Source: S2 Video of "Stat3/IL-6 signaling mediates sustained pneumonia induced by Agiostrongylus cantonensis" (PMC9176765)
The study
The authors give infective third-stage larvae (L3) of this parasitic nematode by mouth to mice (a nonpermissive host) and rats (a permissive host), then follow where the larvae go and what happens in the host's tissues.

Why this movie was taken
It accompanies the larva counts that were used alongside live fluorescence imaging of organs. C57BL/6 mice received 100 to 300 L3 by gavage and were killed at set times; organs were removed, cut up or homogenized, and searched under a stereomicroscope. This movie is of mouse liver material at 4 hours post-infection. It is a single view that appears to be transmitted light, with no fluorescent marker visible; larvae in the tracing experiment had been stained with a green dye (Nuclear Green LCS1), but whether those filmed here were is not stated. Scale, magnification and playback speed are not given. A caption at the bottom names the sample; the corner logo and closing card come from video-editing software and are not data.

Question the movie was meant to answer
Are larvae present in the liver material at this time, and if so, what do they look like and do they move?

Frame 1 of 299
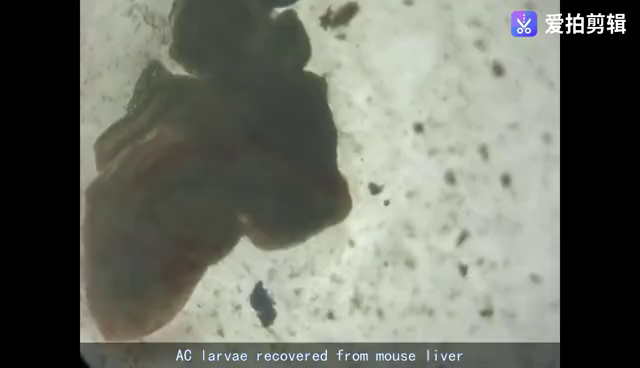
The system is a parasitic nematode inside the organ that filters blood from the gut. From other work, swallowed *Angiostrongylus* L3 cross the intestinal wall, and those entering its veins are carried by the portal vein to the liver. There, blood seeps through sinusoids between plates of hepatocytes. A larva is roughly half a millimetre long and wider than a sinusoid, so it would probably have to lodge, force its way through or stay in larger vessels to reach the heart and lungs. L3 move by contracting longitudinal muscles against a pressurised body cavity beneath a tough cuticle, which gives bending and coiling. Such movement would show that larvae are alive 4 hours after gavage, though not which route they took.

Here the liver has been removed and broken up, so blood flow has stopped and any active movement must come from the parasite. A thick tissue piece, probably liver parenchyma, blocks most of the light; its thinner edges look reddish brown, consistent with blood and pigment-rich hepatocytes. Around it lie irregular fragments, probably tissue debris and cell clumps. None has the smooth, slender, tapered body of a larva, so no worm is identifiable yet despite the caption; one could be hidden within or beneath the opaque tissue.

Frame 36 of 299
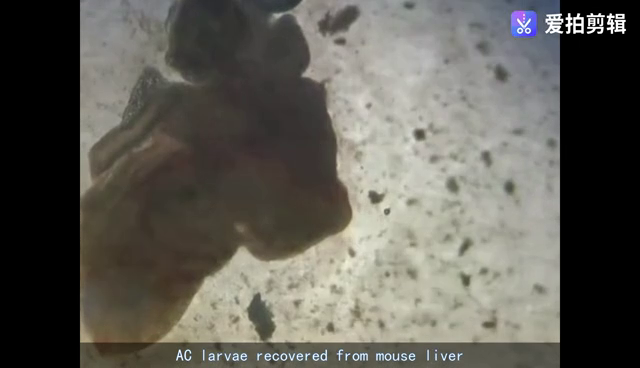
No larva can yet be told apart from the liver debris, because the layer in which a worm could lie is blurred for most of this interval and the light dips sharply before recovering. The tissue piece keeps its folds and notches, and the larger cell clumps shift together in one direction as focus changes. That pattern fits refocusing, not swelling of the tissue or a parasite pushing through it. A slender L3 would lose its weak edges first under these conditions, so its apparent absence says little about whether larvae are present or moving.

The sharper view at the end shows more fine particles, probably hepatocyte clumps and blood cells released when the organ was broken up, and a ragged, translucent flap at one edge of the tissue, perhaps capsule or connective tissue. Beside the tissue's inner edge, a faint strand runs out from a thin, blood-tinged flap into the fluid. It could be a shred of tissue or a larva; in a still, soft view only bending of its own would separate the two.

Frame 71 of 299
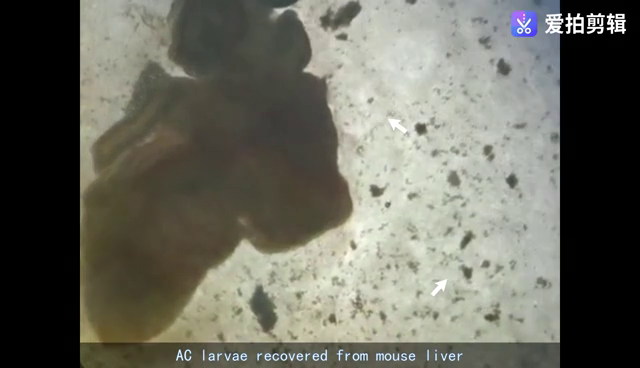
At least one larva is alive and bending in the fluid beside the liver piece. As the debris layer sharpens, the strand that reached out from the tissue's thin, blood-tinged flap bows, loops and straightens within a few frames, first around frames 50 to 56 and again by frame 68, while the dark cell clumps beside it stay put. Tissue shreds drifting in fluid would move with their neighbours; a slender body that changes its own curvature must be driven by muscle, one side shortening against the pressurised body cavity while the other lengthens.

The authors then mark this site and a second one, farther from the tissue among the debris. There the change is fainter: thin lines sweep between neighbouring clumps, probably a second larva at a slightly different depth. An L3 has an unpigmented body and clear cuticle, so it bends light more than it absorbs it and its outline comes and goes with focus.

Both worms lie outside the parenchyma now. That does not show where in the liver they had been, since breaking up the organ could have released them from vessels or tissue.

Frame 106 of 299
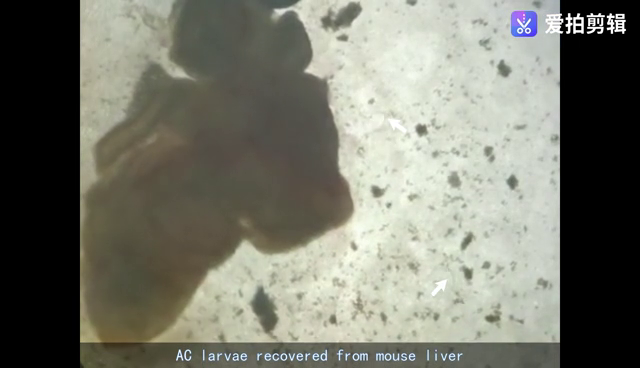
Two larvae are writhing, one at each marked site. The one nearer the tissue curls into an arc, straightens and recurves over and over, returning to a similar pose about every 15 frames (near frames 76, 90 and 104). The farther one sweeps between the clumps and by frame 94 can be followed as a thin, smooth hook that is gone from that position by frame 100. Away from these sites the cell clumps hold still, so the motion belongs to the worms and is not a current or a moving stage.

Such repeated reversal needs longitudinal muscle shortening on alternate sides, with the body cavity's pressure and the stiff cuticle restoring the opposite bend. It shows that these larvae have working nerve and muscle after leaving the gut and being taken from the liver. Each larva bends hard but moves little, probably because fluid gives the body nothing firm to push against, whereas a vessel wall or tissue would.

The paler tissue and fluid come from brighter illumination, not from blood or pigment leaching out of the hepatocytes.

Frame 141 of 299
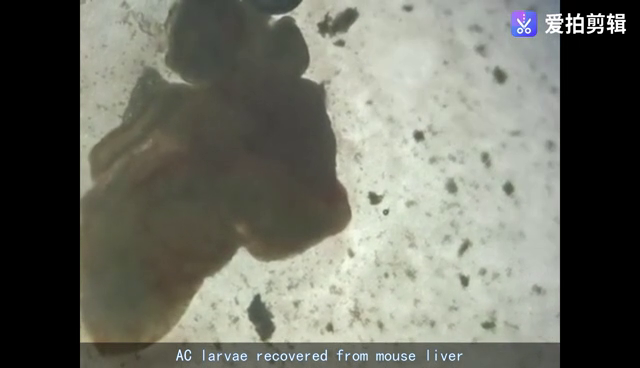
Both larvae keep bending and begin to rearrange the liver debris around them. The farther worm is clearest near frames 108 to 112, as a smooth, even-width hook arching up and over beside a cell clump; within a few frames it has opened into a different curve. The fan of fine particles next to it starts to change its arrangement. The larva nearer the tissue arches in turn and shifts along the tissue edge toward a small dark cell clump, which then moves from its long-held place while larger clumps around it stay fixed. A worm's body pressing on loose cells would do this; drift of the whole view would move every clump alike.

The authors' marks disappear near frame 123, and focus then leaves the debris layer as the whole view shifts slightly. The larvae fade with the fine debris, the near one leaving only a soft, bent line. This is loss of contrast in transparent animals, not rest: changes of shape can still be made out while they blur.

A small round body with a dark rim comes into focus near one clump, probably a lipid droplet or air bubble.

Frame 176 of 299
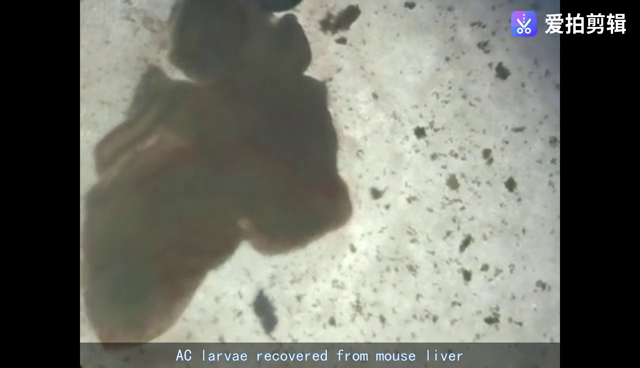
Larval bending reappears as focus returns to the debris layer, so the worms had gone on moving or soon resumed. The larva nearer the tissue curls around the small dark cell clump, forming a deep curve beneath it near frames 164 to 168 and an arch beside it by frame 172. The clump is nudged to and fro and ends up displaced from its earlier place, while larger clumps nearby stay fixed. The farther larva has worked its way in among the fine particles beside the short dark rod of debris, which itself holds its shape and place; near frames 168 to 172 its thin body bows, and the particle fan there is no longer arranged as it was before the blur.

Both sites have therefore shifted since the authors marked them: each worm has advanced by a good part of its own visible length. This is slow progress for so much bending, as expected if a larva slips in thin fluid and gains purchase only where it meets cell clumps.

At frame 176 alone both bodies are nearly invisible, so a single still image can miss a live, active larva.

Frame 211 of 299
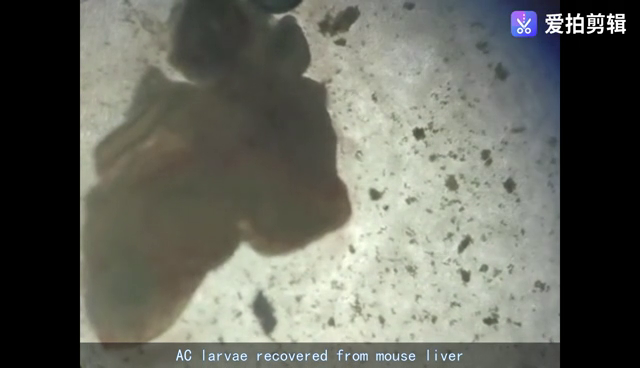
Both larvae are at their most readable and still bend actively. The farther one forms an open arc beside the short dark rod near frames 184 and 198, then a long S-shaped curve near frames 204 to 208, with its thin, even body lying among the displaced particles. The one nearer the tissue is a wave at frame 188, an arch at frame 200 and a shallow cup by frame 205, and has now moved past the small dark clump it had pushed aside. Poses recur at roughly 15 to 16 frames in both worms, the rhythm measured at the marked sites earlier, so the beating has not visibly weakened.

Repeated, alternating bends with two curves present along one body point to coordinated muscle activity passing along the worm, not a dying twitch. In *Caenorhabditis elegans*, the form and speed of such waves depend on the resistance of the surroundings (PMC4277086), so these larvae would probably bend differently inside a vessel or between hepatocytes.

The deepening shadow at the outer edge of the fluid comes and goes with the light and is not pigment or blood spreading from the tissue.

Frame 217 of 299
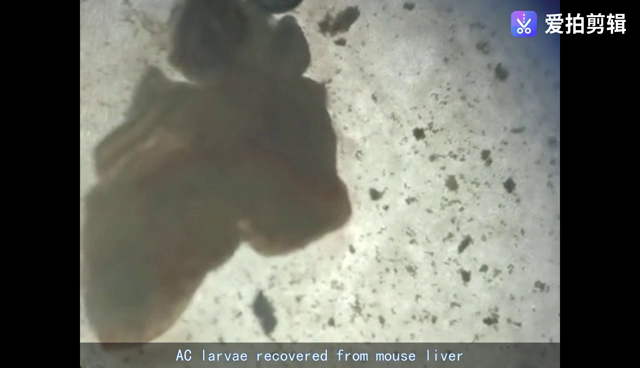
The larvae are still bending in the last few moving frames. The worm nearer the tissue raises a narrow arch near frame 213 where a flatter curve had been, and the farther worm's long curve gives way to a faint bend against the particles beside the rod. The larger cell clumps stay where they are, so these changes again belong to the animals. By frame 217 both outlines are almost lost, which fits a transparent body passing through a pose or depth with little contrast, and does not mean that the larvae have stopped.

The slight change in reddish tone within the tissue probably comes from the shifting light, since dead parenchyma with no blood flow has no obvious way to redistribute its blood so quickly.

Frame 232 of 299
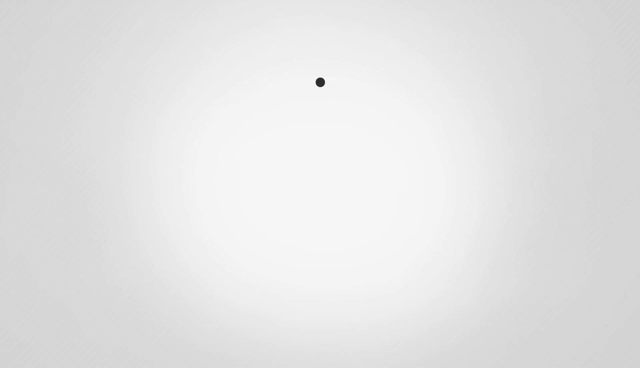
The larvae cannot be followed here, because the picture is a held still: from frame 217 until the closing card, nothing changes anywhere in the liver material. The worms' apparent stillness is therefore not rest, and these frames cannot be used to judge how active they are. The dark dot on the closing card is neither a cell nor a larva.

The live evidence stops with two slender worms in the fluid beside the liver piece, both still bending. Their own bending, and the cell clump and fine particles they displaced, show that larvae recovered from liver 4 hours after gavage can be alive and vigorous. That they are L3 of this species rests on the authors' caption and the infection itself, since internal structures are not resolved.

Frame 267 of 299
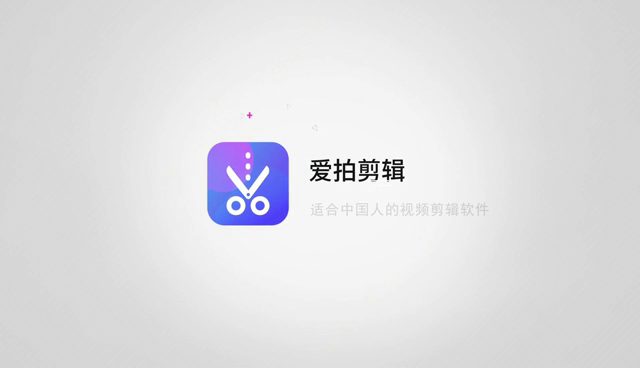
Neither liver tissue nor larvae are in view over this interval: the frames show only the editing software's animated logo and title, so none of this motion is biological.

My reading therefore stays where the liver footage left it: two larvae alive and bending in mouse liver material at 4 hours. A moving worm shows that a larva survived the stomach and gut wall to reach the liver; whether it came through the portal vein or by another path would have to come from sampling several organs over time.

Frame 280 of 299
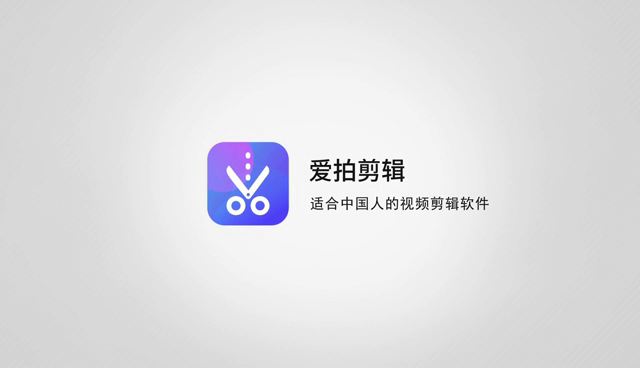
The liver material and the larvae remain out of view; only the editing software's title is in place, so this interval holds no biological change and cannot alter the reading of the sample.

The movie's question is answered in the main: slender worms were present in the liver material at 4 hours, and they moved on their own. That matters because a larva carried passively into the liver by blood would need working muscle to force its way onward through vessels narrower than its body. The bending seen here shows that it has that capacity, not that it used it inside the intact organ.

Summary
The system is a nematode larva in transit through a host organ. From other work, swallowed *Angiostrongylus* L3 penetrate the gut wall and travel in the circulation (PMC12042383); those entering gut veins would reach the liver in portal blood. L3 are about 24 to 35 micrometres wide (PMC3748073) and mouse sinusoids about 4 (PMC3932198), so to go on they must use larger vessels or force a passage, bending with longitudinal muscles against a pressurised body cavity. This movie samples mouse liver at 4 hours, after removal and disruption, so blood flow has stopped and active movement is the parasite's.

Two slender larvae bend repeatedly in the fluid beside a thick, reddish-brown piece, probably parenchyma. One is recognisable from about frame 50, before the authors' arrows (frames 64 to 123); the second, farther out, is clearest near frames 108 to 112 and 184 to 210. Both return to similar poses about every 15 to 16 frames until the moving footage ends at frame 216. Over roughly 140 frames each shifts by about its own visible length, displacing loose debris, while the tissue and larger clumps keep their shapes and move only with the view and focus. Frames 217 to 230 are a held still, followed by a closing card.

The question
The movie answers it largely. On presence, two larvae lie in the liver material, at the sites the authors mark, as independently bending bodies. On appearance, each is thin, smooth, nearly transparent and of even width, forming hooks, arches and S-shaped curves; its edges fade whenever focus or contrast drops, so single frames such as 176 or 217 can miss it. On movement, both are alive and bend throughout the readable footage, with little net travel. Stage, species and internal anatomy are not resolved and rest on the infection and caption. Speeds cannot be given in real units because playback rate and scale are not stated, and the route to the liver is not shown.

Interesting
1. Both larvae lie free in fluid, and the one nearer the tissue is first seen reaching out from a thin, blood-tinged flap at its edge (frames 44 to 60). It might have been leaving the tissue, been washed from a vessel, or only overlapped the flap. Confidence is high for position, low for origin. Serial sections of intact, fixed liver with endothelial staining would separate these.

2. The larvae bend hard but advance little: about nine bending cycles carry each roughly one visible body length. Slip in thin fluid is a likely cause, since nematode gait depends on resistance (PMC4277086). Confidence is high for the bending, moderate for the travel, low for the cause. Filming recovered larvae in fluid, gels of rising stiffness and narrow channels would test whether walls improve their progress.

3. The larvae push host cells. A small dark clump held its place until about frame 128, then was nudged to and fro and left displaced, and fine particles at the other site were rearranged, while larger clumps stayed fixed. This is contact in a dish; whether such force damages hepatocytes or sinusoids in the intact liver is a guess. Perfused infected and uninfected livers compared by histology for haemorrhage and cell death around larvae would test it.

